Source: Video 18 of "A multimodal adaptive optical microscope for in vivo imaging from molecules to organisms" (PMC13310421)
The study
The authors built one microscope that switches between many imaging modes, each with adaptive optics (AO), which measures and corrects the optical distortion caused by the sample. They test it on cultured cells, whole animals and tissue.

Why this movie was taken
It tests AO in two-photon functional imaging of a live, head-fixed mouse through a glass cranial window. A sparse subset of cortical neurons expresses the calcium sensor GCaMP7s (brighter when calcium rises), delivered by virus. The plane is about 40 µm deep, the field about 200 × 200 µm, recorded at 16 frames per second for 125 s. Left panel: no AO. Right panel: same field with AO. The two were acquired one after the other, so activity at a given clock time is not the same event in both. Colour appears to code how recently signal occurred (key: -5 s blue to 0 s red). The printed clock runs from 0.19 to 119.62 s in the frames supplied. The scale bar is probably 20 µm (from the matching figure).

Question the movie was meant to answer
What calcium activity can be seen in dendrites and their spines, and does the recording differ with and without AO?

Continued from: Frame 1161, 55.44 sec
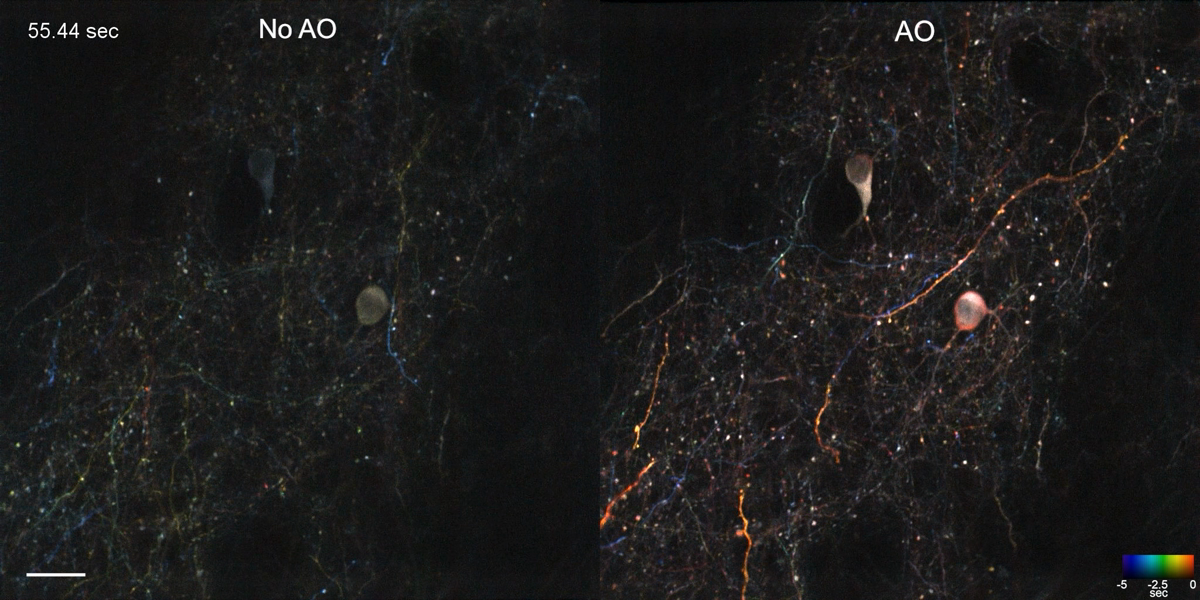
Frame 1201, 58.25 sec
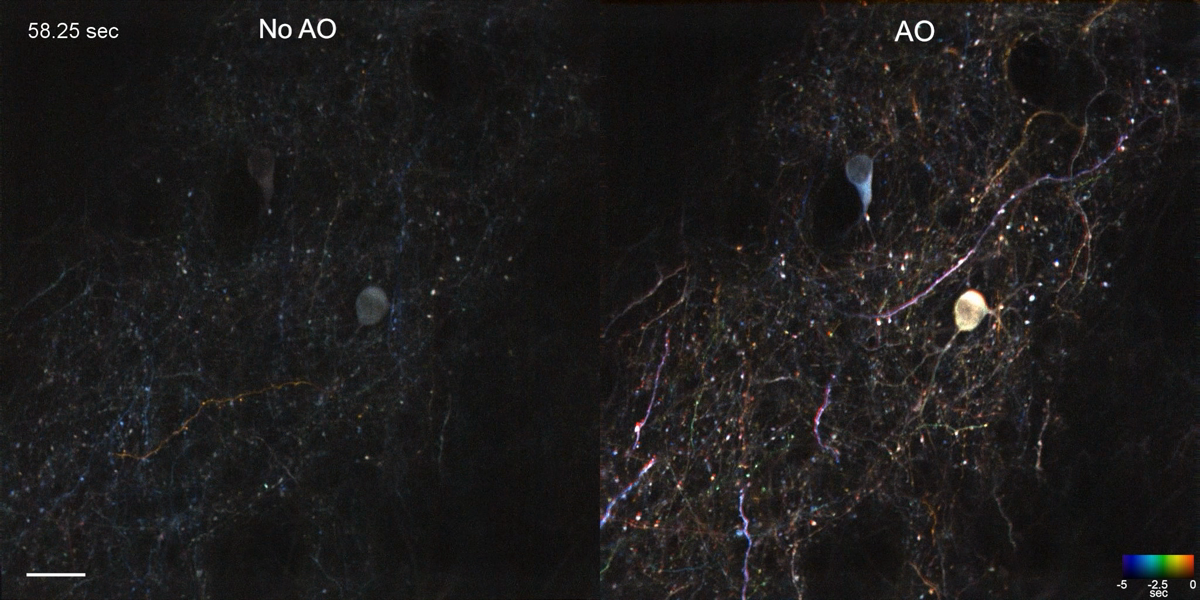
The dendrites that spiked together do so again, now inside the broadest calcium rise so far. With AO, the long oblique neurite and its distant partners age in step until 57.69 s; by 58.25 s new signal overlaps the old in all of them, though less in the segment at the deep-field edge, just under 4 s after their first event. Puncta and thin processes across the field brighten at the same time, peaking near 58 s, so this second coincidence is weaker evidence for a shared cell than the first. Signal edges begin to separate slightly as the tissue starts to slide sideways, which suggests the mouse moved.

The two cell bodies diverge. The pear-shaped soma mostly ages, so its rise was brief, whereas the round soma gains fresh signal from about 56 s, peaks near 57 s and turns pale along with the dendrite at its base, fitting repeated spiking that keeps calcium high. This mismatch makes a shared focal shift a poor explanation.

A beaded segment roughly 25 µm long, below the round soma, loads by 56.00 s and then only ages, so it is driven independently. A curved neurite farther off activates by 57.44 s.

Without AO, one thin neurite, nearly 70 µm long, lights by 57.44 s while both somata stay quiet.

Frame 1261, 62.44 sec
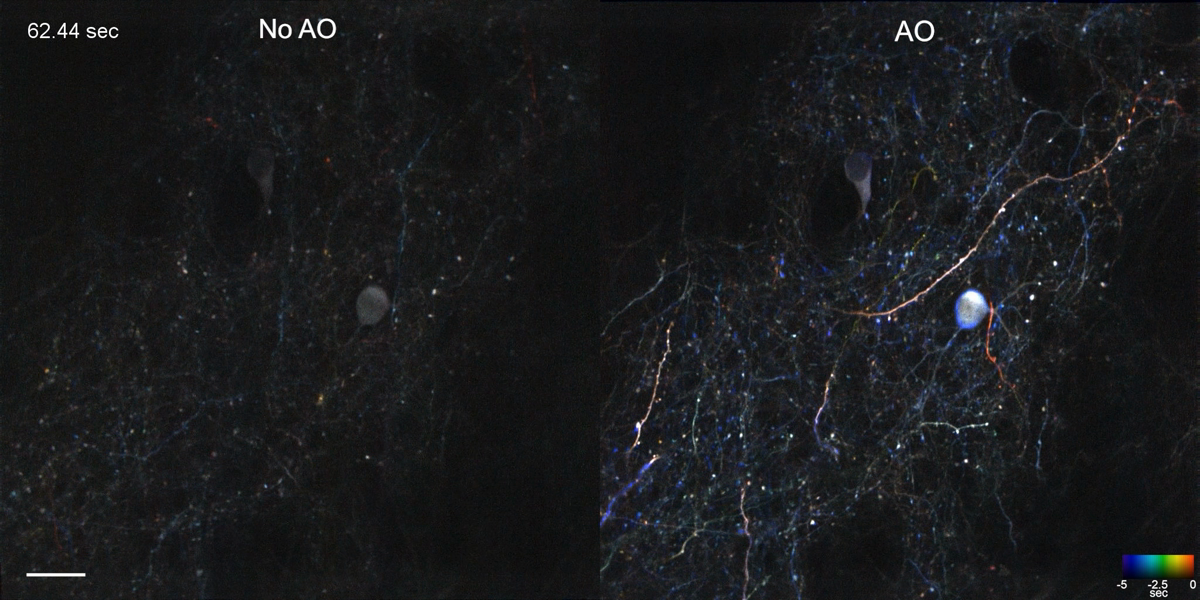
The field-wide event dies away while the tissue slides. With AO, puncta and thin processes that became recent together by 58.81 s age in step. Between about 57.5 and 59.5 s the whole field moves sideways by roughly 0.6 µm, so fine neurites look doubled, one contour newer than the other. Movement of the mouse probably accompanied the calcium rise and may have caused arousal-linked activity; some fine fringes are motion alone. Reference puncta keep their brightness, so no large, lasting change of focus is evident.

A more selective third event follows. From about 61 s the long oblique neurite and its partners gain new signal again, weakest in the segment at the deep-field edge. The thick neurite at the field's margin only ages, although a short tip beside it fires with the tuft. The thick neurite may therefore be another cell, have slipped from focus, or not have been invaded by the spike.

The round soma's rise ages to an old-dated rim, yet the branch beside it loads by 61.56 s and strengthens along roughly 30 µm by 62.44 s. It continues across and beyond the soma's own process, a crossing dendrite. The beaded segment below refires near 59.5 s.

Without AO, two thin neurites activate together by about 60 s, then age.

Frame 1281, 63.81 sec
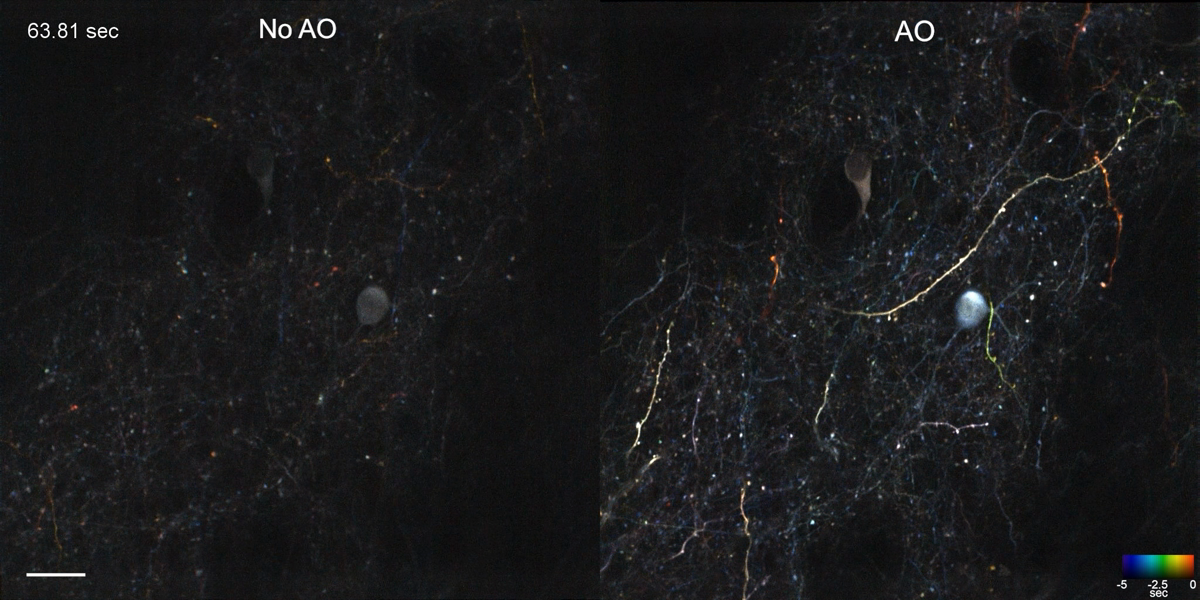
A new set of neurites fires while the tuft's third bout continues. With AO, a neurite roughly 45 µm long that meets or crosses the far part of the long oblique one becomes recent by 62.94 s. A short process below the pear-shaped soma and a segment at the field's edge beside it in time also load. The 45 µm neurite stayed out of the tuft's events near 54, 58 and 61 s, so it is probably another cell's process, or less likely a locally spiking side branch. The three newcomers could share a neuron or an input.

The long neurite and its partners take in one more, smaller dose of calcium near 63 s, and their repeated entries overlap in the time window, so they stay pale. A beaded process near the neurite's far end instead ages cleanly. It carries the bright branch's time stamp of about 62 s, as does the neighbouring edge process, so it more likely belongs with that branch than with the tuft.

The branch beside the round soma also ages uniformly, marking one brief event, while the soma's old-dated rim fades without a fresh rise, again favouring a crossing dendrite.

Without AO, a few thin neurites activate separately, near 63 s.

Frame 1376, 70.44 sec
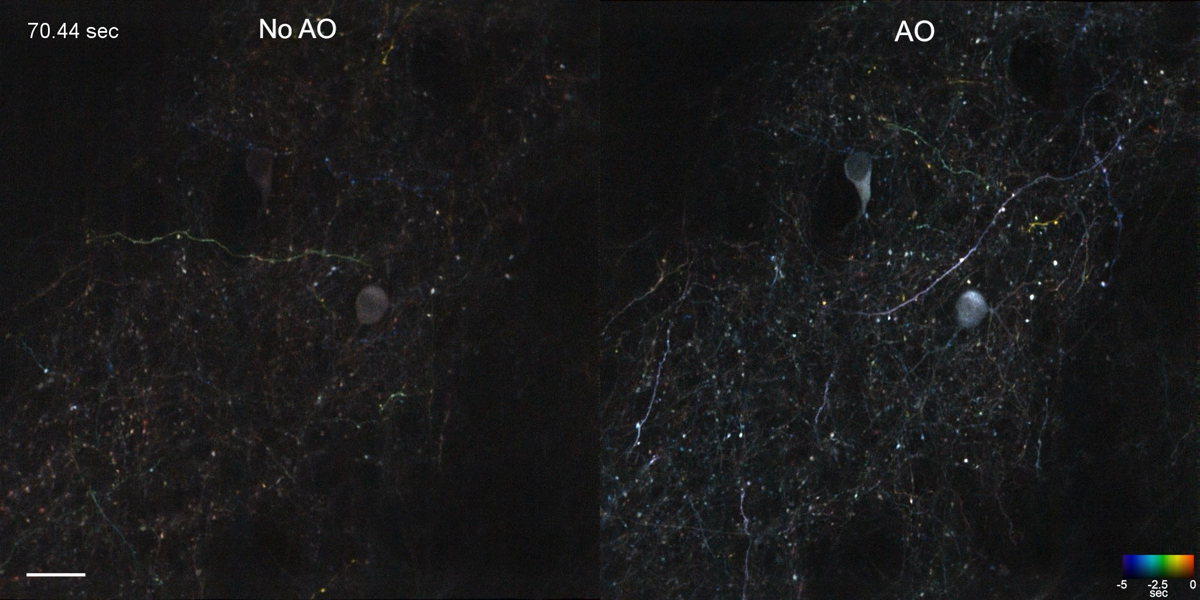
With AO, the long oblique neurite and at least two distant partners spike again together at about 66–67 s, strengthening the single-tuft idea. New signal first mixes with old, and by 68.25 s all carry the same time stamp. The 45 µm neurite refires earlier, near 65.5 s, and ages ahead of them, which supports its belonging to another cell.

The round soma and its own process gain recent signal by 64.94 s, alongside many puncta, while the bright branch beside them simply ages and disappears. That again favours a crossing dendrite. A weaker rise near 68 s includes the pear-shaped soma and puncta, probably through shared drive, though a small focal shift could add to it.

Brief, separate events follow: a neurite meeting the oblique one loads by 68.25 s, then a roughly 10 µm segment with side puncta by 69.38 s, perhaps a local dendritic event.

Without AO, a thin neurite nearly 100 µm long fires by 68.25 s. Another, passing the pear-shaped soma, fires near 67 s; one in the same place fired near 65 s with AO, probably the same axon or dendrite.

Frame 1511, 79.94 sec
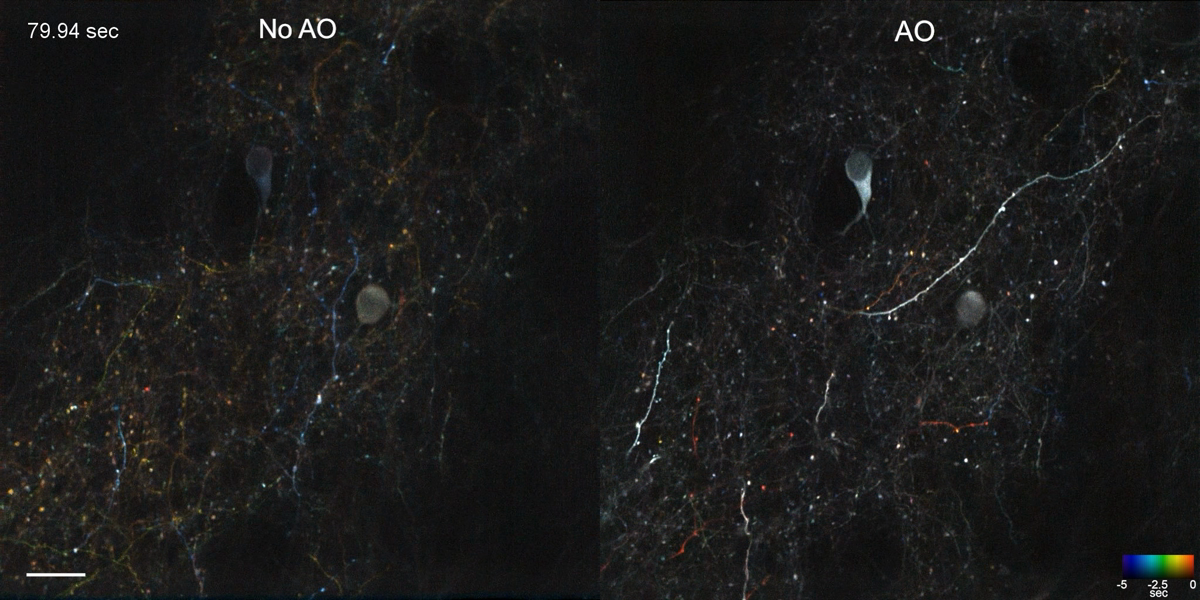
The neuron I suspect of owning the scattered tuft branches starts a new sustained bout. With AO, after its 66 s signal ages away, the long oblique neurite and three distant segments become recent together by 76.56 s, brighten by 78.25 s and turn pale by 79.94 s. They load first near 75.5 s, more strongly near 77 s and again near 79.8 s, so repeated spikes, with slow GCaMP7s decay between them, explain the lasting signal better than one plateau. Most branches respond less strongly than at 54–58 s, although the segment nearest the field's margin matches its earlier peak. A short tip in line with that segment joins every time, but the thick neurite beside the tip, bright at 54 and 58 s, stays near baseline. It is therefore probably another cell or has moved out of focus.

The pear-shaped soma and its basal processes rise with the tuft while the round soma stays flat, favouring shared drive over focal shift. A beaded process crossing the neurite fires alone near 73.5 s, probably an axon.

Without AO, several long neurites light together by 74.94 s and age in step. The pear-shaped soma rises near 76 s, and a field-wide rise follows near 78 s, with the round soma recent by 78.25 s.

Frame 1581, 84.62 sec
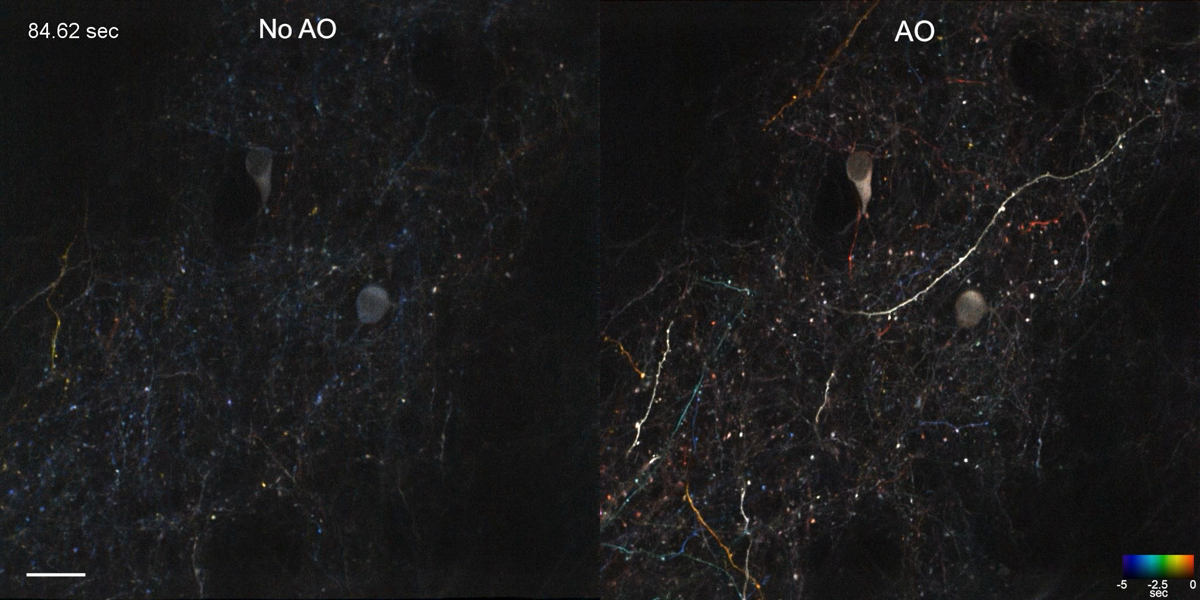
The suspected tuft neuron keeps reloading with calcium while other neurites fire in turn around it. With AO, the long oblique neurite and its three distant partners stay pale, but their tints shift nearly in step: new signal mixes with old by 80.44 s and again by 82.94 s. Repeated spiking therefore explains the sustained signal better than one long plateau, and the matched timing strengthens the single-tuft idea.

The beaded segment below the round soma and at least two distant processes fired together near 80 s and aged in unison. A spiny-looking neurite roughly 90 µm long, with a short segment near its end, fires by 82.12 s. Its side puncta share the shaft's timing, suggesting branch-wide entry, and it is driven separately from the short process it crosses. Three more segments load by 83.81 s. By 84.62 s the pear-shaped soma, its basal process, the round soma and many puncta gain recent signal, probably through shared drive.

Without AO, the earlier field-wide rise ages, then a second, slightly weaker one peaks near 81 s. The pear-shaped soma rises clearly with it, to well above its resting level, and the round soma more weakly, so the two cells share this event. An edge neurite fires by 82.94 s.

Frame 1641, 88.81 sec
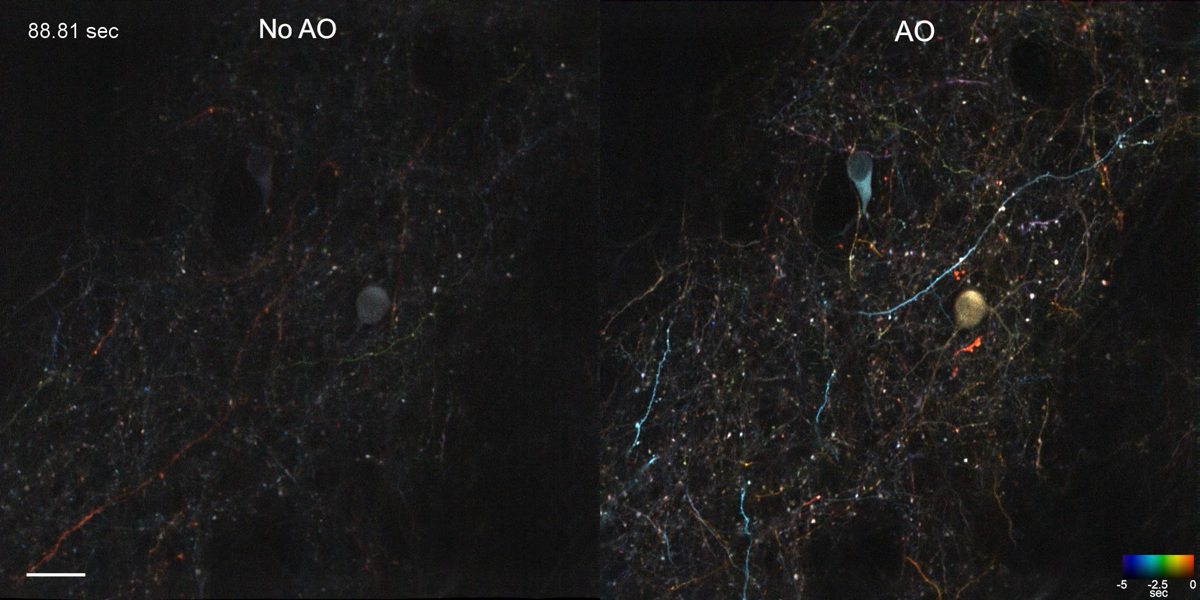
A field-wide calcium rise begins as the suspected tuft neuron finishes its sustained bout, and it is strongest around the round neuron. With AO, the long oblique neurite and its distant partners gain fresh signal once more by 86.56 s, then age together, fitting another spike followed by quiet. A thin process reaching from it toward the round soma shares that timing, so it could be a side branch or a co-active axon.

The round soma rises strongly by 87.44 s and its radiating processes follow it in time, while the pear-shaped soma ages with the tuft and dims; this mismatch argues against focal shift and fits somatic spiking. By 88.25 s a knobby segment roughly 10 µm long below the round soma and a tight cluster of puncta above it light together. Their lag of about a second makes simple back-propagation unlikely. Puncta and several thin neurites across the field also load then, and the field peaks near 88.8 s, so the two may simply share that wider drive; clustered boutons of one axon or a local dendritic event remain possible.

The spiny short process ages cleanly, so it had one brief event. Without AO, a neurite well over 100 µm long fires by 88.81 s, while the round soma stays quiet.

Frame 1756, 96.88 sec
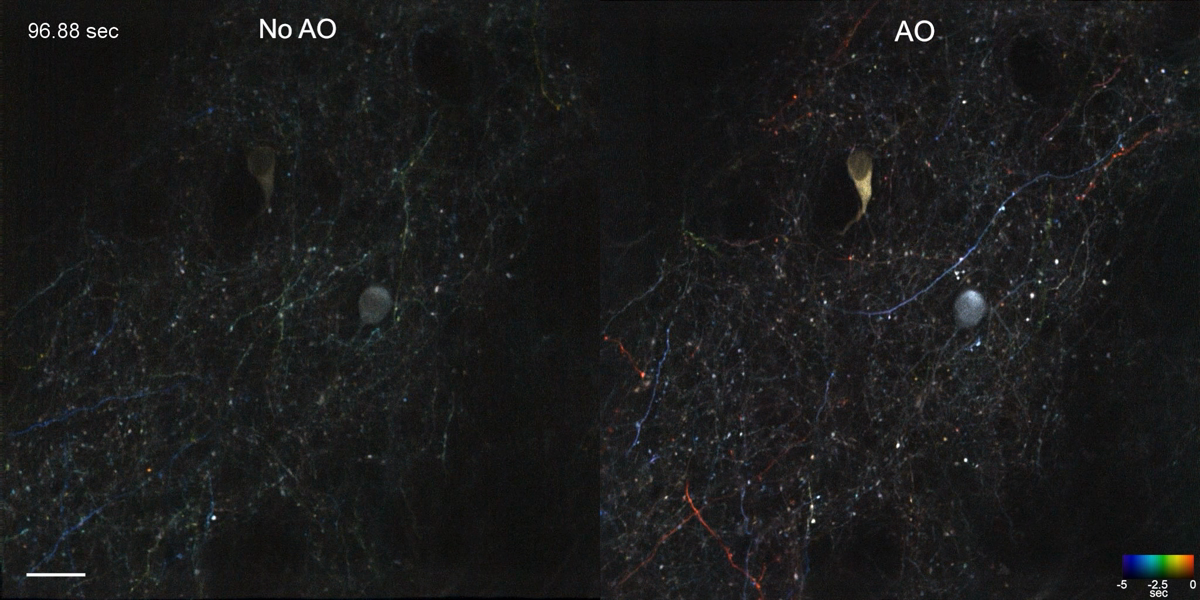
The suspected tuft neuron fires again while calcium near the round cell only slowly clears. With AO, the long oblique neurite and its distant partners mix faint new signal with old by 91.56 s, reload clearly by 94.06 s, then carry one matching time stamp from 95.44 s, fitting a brief shared spike.

The round soma stays pale, then shifts toward older signal, so calcium falls slowly after its strong rise. The knobby segment below it also turns pale before ageing, which suggests seconds of sustained entry. The nearby puncta stay neutral instead, making a shared axon or dendrite less likely than I suggested.

The pear-shaped soma rises twice, near 90–92 and 95–97 s, without matching round-soma rises. By 96.88 s a branched deep-field neurite and beaded processes elsewhere light while the tuft ages, so they are probably other cells with common input.

Without AO, one neurite fires by 92.69 s and ages cleanly; a field-wide rise follows near 94 s, partly background, since unlabelled tissue tints too.

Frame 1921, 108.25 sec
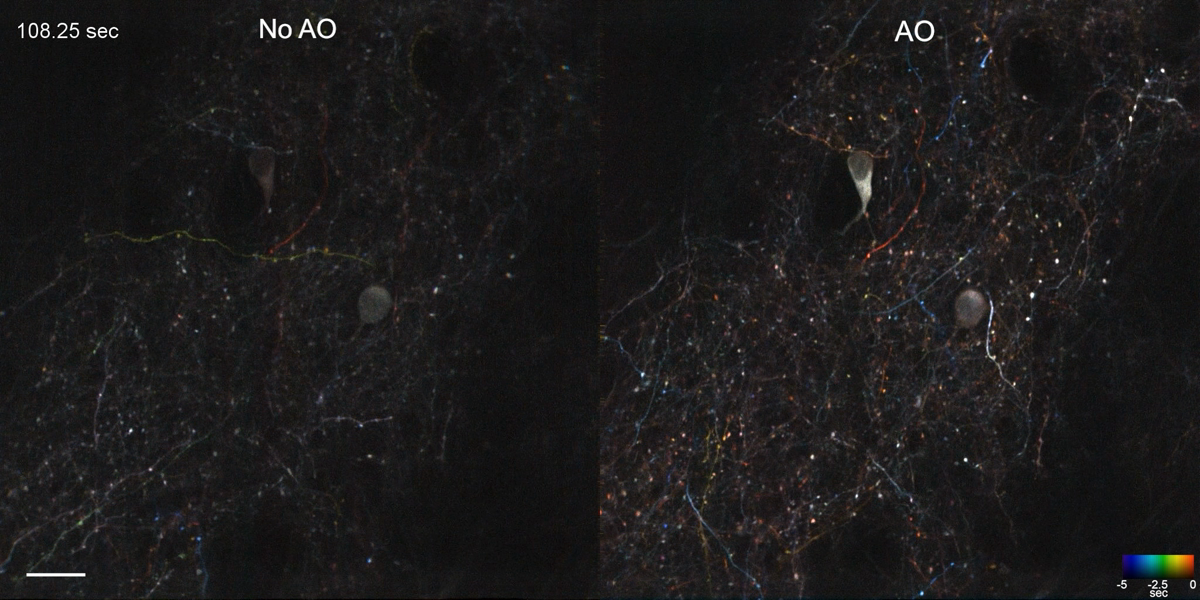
Several neurites take in calcium together, then part company. With AO, the bright branch beside the round soma, the beaded edge process, the branched deep-field neurite and a thin neurite beyond the pear-shaped soma are all recent at 104.38 s and age in step by 106.31 s. The bright branch and the edge process then reload together near 106.8 s, 3 s after their first entry, so by 108.25 s they are pale while the other two mainly age. This pair has matched in every strong event so far, which makes two branches of one cell likely; the other two neurites are probably different cells that shared the first drive.

Puncta across the field become active only by 108.25 s, about a second after the pair reloads. The bright branch loaded while the round soma dimmed, again favouring a crossing dendrite; the soma rises only with the later, field-wide event. The pear-shaped soma stays pale, suggesting sustained firing. The suspected tuft neurite reloads near 99 s and more weakly near 102 and 105 s, then fades.

Without AO, a roughly 100 µm neurite fires near 106–107 s. A curved neurite below the pear-shaped soma is recent at 108.25 s in both recordings; since they were sequential, the timing is coincidental, but it is probably the same process.

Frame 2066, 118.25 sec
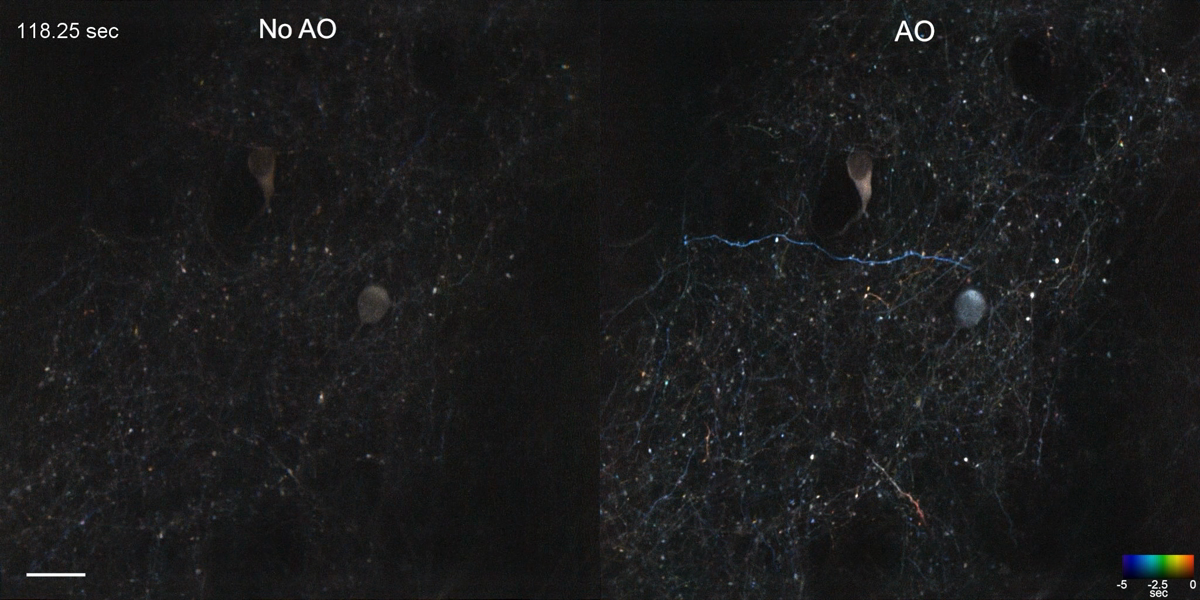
The round neuron fires strongly within another field-wide rise, while two crossing neurites keep partly separate schedules. With AO, puncta and thin processes across the field peak near 111.5 s. The round soma peaks then, at about 111–112 s, with its basal process and an oblique neurite passing it, then slowly ages. The curved neurite below the pear-shaped soma, recent near 108 s, takes in calcium again in the same event, then ages, so shared drive is likely.

The roughly 95 µm neurite it meets instead loads near 110 s, gains only a little at 111.5 s, reloads most strongly near 114.5 s, and reads as uniformly old by 118.25 s. Brief, length-wide entry fits spikes, and the mismatched timing suggests two cells. A deep-field neurite and an edge process share the first long-neurite event but then only age, favouring common input over one shared cell.

The bright branch beside the round soma fades as that soma peaks, again favouring a crossing dendrite. By 118.25 s the pear-shaped soma rises weakly and two short segments light, probably independently.

Without AO, a neurite in the long one's place ages from its 106–107 s event, so it is probably the same process; afterward activity stays sparse.

